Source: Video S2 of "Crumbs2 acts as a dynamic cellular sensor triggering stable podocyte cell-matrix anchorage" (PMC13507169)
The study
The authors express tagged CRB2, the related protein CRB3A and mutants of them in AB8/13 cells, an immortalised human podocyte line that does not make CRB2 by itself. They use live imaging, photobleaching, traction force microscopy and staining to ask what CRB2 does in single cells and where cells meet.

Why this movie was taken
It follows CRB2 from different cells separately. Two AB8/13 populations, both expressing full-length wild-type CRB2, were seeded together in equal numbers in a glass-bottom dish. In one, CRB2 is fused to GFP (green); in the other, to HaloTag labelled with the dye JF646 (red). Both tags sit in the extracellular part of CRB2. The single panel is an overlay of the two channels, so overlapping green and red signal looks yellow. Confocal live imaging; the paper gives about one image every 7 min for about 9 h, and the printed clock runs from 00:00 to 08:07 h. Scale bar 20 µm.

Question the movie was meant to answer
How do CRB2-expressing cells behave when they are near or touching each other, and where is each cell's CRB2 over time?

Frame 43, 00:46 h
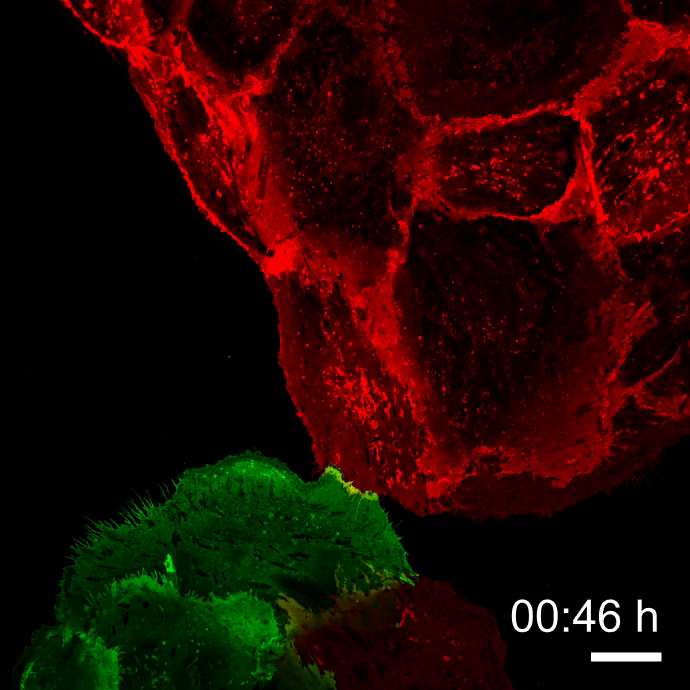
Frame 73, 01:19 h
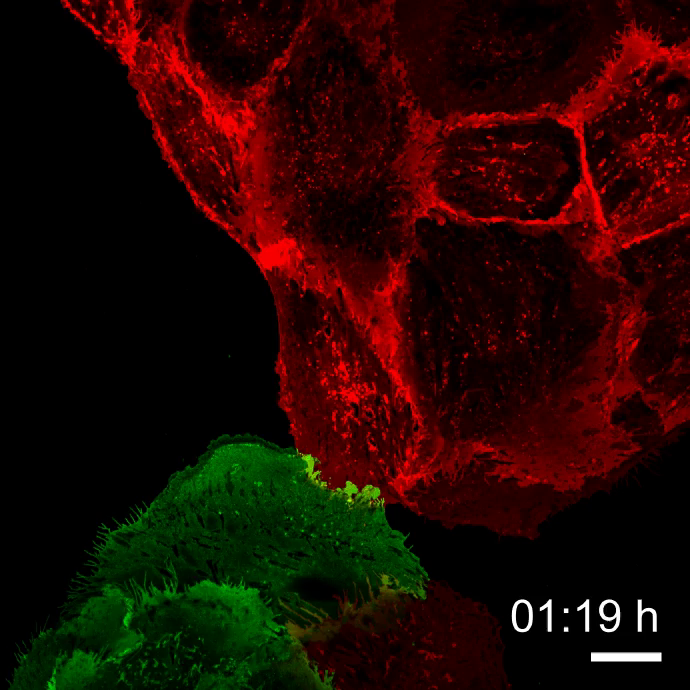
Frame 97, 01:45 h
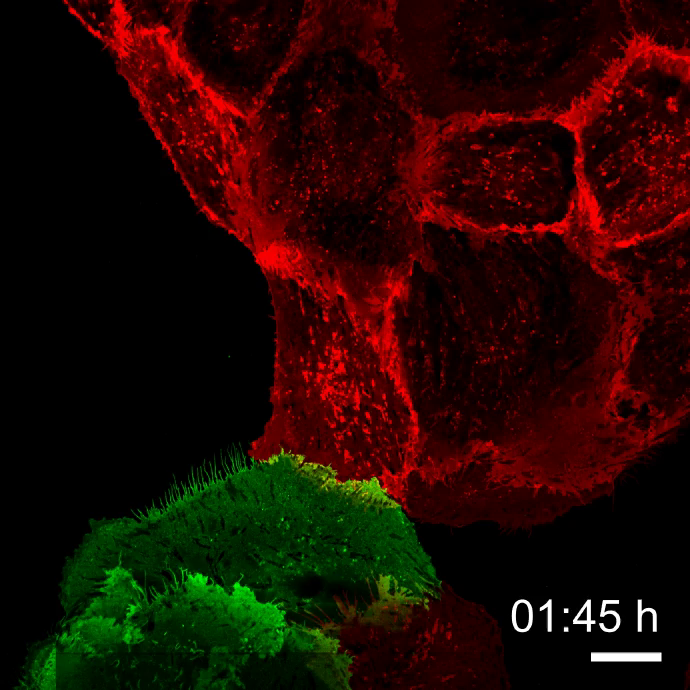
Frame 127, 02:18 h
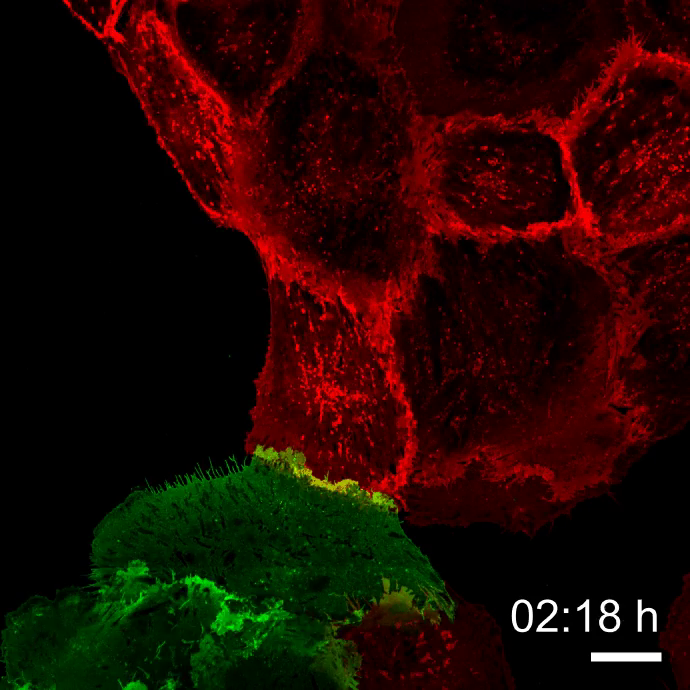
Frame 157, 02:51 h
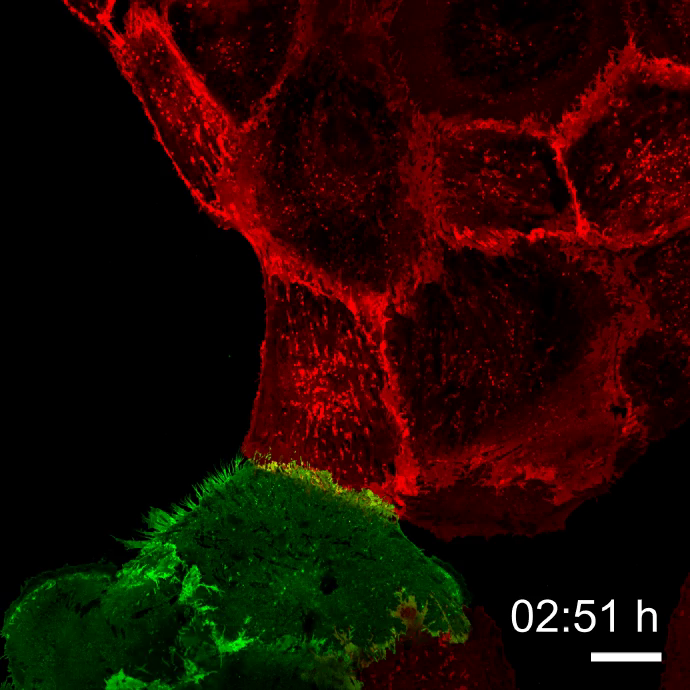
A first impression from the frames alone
CRB2 rises on only one side of a lasting mixed-tag contact. Seen: GFP-CRB2 is clearly brighter in the overlap than in the adjoining lamella for over seven hours, while Halo-CRB2 there stays near its own cell's uncovered level. The adjoining GFP cell later builds a second seam of similar appearance. Known: simple symmetric trans pairing would be expected to gather both partners, unless one is in excess or poorly reported. Inference: the GFP margin may be folded, the lower-expressing side may be the only one enriched, or the tags may report different pools. If JF646 was a pulse label that was then washed out, Halo shows only old CRB2 while GFP also shows newly made CRB2, so new CRB2 delivered to the contact would be invisible on the Halo side. The background does not give the labelling schedule.

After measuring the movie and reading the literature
Both cells' Crumbs2 gathers at contact, but unequally
Where green-tagged and red-tagged podocytes touch in one filmed field, Crumbs2 of both cells becomes denser at most places and times; the green side gains more against one red cell and about equally against another, so the claim that only one side rises does not hold in general.

Tests that could settle the cause, a tag swap, a membrane dye or a second Halo dye, are not in this dataset. What follows establishes what is seen, in one field, at four mixed cell pairs.

When CRB2-expressing podocytes touch, CRB2 collects where they meet. The first reader saw green CRB2 rise at the upper contact while red stayed level, and suggested one-sided enrichment or a dye that shows only old protein.

The green rise is real. GFP-CRB2 peaks at 2.13 times its own nearby membrane over 68 time points, and exceeds the red ratio at all 68. But red also rises: 1.41 times, above a matched free-membrane control (1.05) at 65 of 68 points, and robust to reference band and threshold. In the first 11 points red is nearly level (1.10x, 6 of 11 above 1.1); in the later 57 it is 1.43x at every point. So the description fits early contact, not the seven hours claimed.

The imbalance depends on the pair of cells. It is strong for two green cells against the same red tip cell (2.24 versus 1.36; 1.67 versus 1.20), weaker against the right-hand red cell (2.00 versus 1.56, green higher at 33 of 45 points) and nearly absent against the lower red cell (1.76 versus 1.66). Labelling is the same throughout, so the label alone does not explain it.

Some measurements go against my reading. At a late green tuft, red is 1.19x against a control of 1.22x, with no detectable rise. Whole-overlap means give red only 1.06x, and a local-maximum test also gives 1.06x, though its control is inflated by vesicles. The green seam exceeds half of a green-green seam by 1.67x.

The old-protein idea has a true premise, a one-hour JF646 pulse then wash. Yet labelled Halo-CRB2 is strong at red-red seams, one of which sharpens late, and the red ratio grows where dilution would shrink it. Most contact CRB2 is mobile within seconds in the paper's photobleaching.

I infer ordinary two-sided enrichment, with unequal contrast from the bright tip cell, a folded green margin or different expression. These are not separated. CRB2-GFP over CRB2-negative cells has a median of 1.00x in Video S1, though its 90th-percentile ratio is 1.32x.

The nearest opened paper is the source itself: it states that both fusions are enriched and shows it in Fig. 7B. Only the per-side numbers are additional, from display-scaled video of one field.

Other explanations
1. Pulse label hides new Halo-CRB2 (about 7%). Premise true: 4 µM JF646 for 1 h, then three washes, before imaging. Against: labelled Halo is at 1.54x at the lower contact from the first two hours; a Halo-Halo ridge sharpens hours after the wash (by eye); the upper Halo ratio rises from 1.10 to 1.43 where dilution predicts a fall. Paper FRAP: contact CRB2 74% mobile, time constant 5.6 s, so surface pools should mix (inference). For: Halo is lower than GFP throughout the upper seam.

2. Folding or microvilli of the green margin (about 45% as contributor, not exclusive). Green margin is filopodial, strongest in the tuft. Against as a plain edge effect: median 1.00x over mCherry cells, though the 90th-percentile ratio is 1.32x. Untested without a membrane dye.

3. Expression mismatch, scarcer side more fully recruited (about 25% as contributor). The dim lower Halo cell shows the highest Halo gain, and the dimmer right Halo cell more than the tip cell. Four pairs only; GFP and JF646 units are not comparable.

4. Display, codec, bleaching or bleed-through as main cause (about 10%). Codec speckle distorts red at green edges, so area medians were used. Fading is mild (red 81 to 59, green 58 to 51). Display gamma is unknown and could change the ratios.

5. Recruitment only on one side across the contact (about 3%): contradicted by 65 of 68 points; not excluded locally at the tuft or in the first hour.

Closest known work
Nearest: PMC13507169 (source, opened). Same cells and contact; reports both fusions enriched and no enrichment against CRB2-negative cells. Left as new: only the per-side numbers, namely a larger GFP than Halo gain at 3 of 4 mixed cell pairs and a slower Halo rise at the upper seam.
PMC10992996 (opened, passages): human CRB1/CRB2 homo- and heteromeric binding by co-IP in HEK293T; cites zebrafish Crb2a/Crb2b cell aggregation. No live contacts or amounts per side in the passages read.
PMC9780758 (opened by keyword; no passage matched): CRB2-GFP variants, surface transport.
PMC5443664 (abstract only, not opened): N-cadherin at mismatched contacts in the fly eye.
Six searches showed no report of one-sided CRB2 enrichment.

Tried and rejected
Whole-overlap averages (Halo 1.06-1.26x) mix in partly covered pixels and vesicle-rich references. Another version gave Halo 0.80-1.33x of near membrane for the same reason. A local-maximum statistic gave GFP 2.88x and Halo 1.91x, but against the same statistic on free membrane Halo is only 1.06x, its control being inflated by red puncta; this counts against a Halo rise if taken at face value. Same-tag seam ratios use cell-body membrane as reference, so only absolute half-peaks were compared. Column-maximum ratios (GFP 2.55x, Halo 1.44x) agree with the profiles. A check crashed; a check returned no output and was rerun as a check.

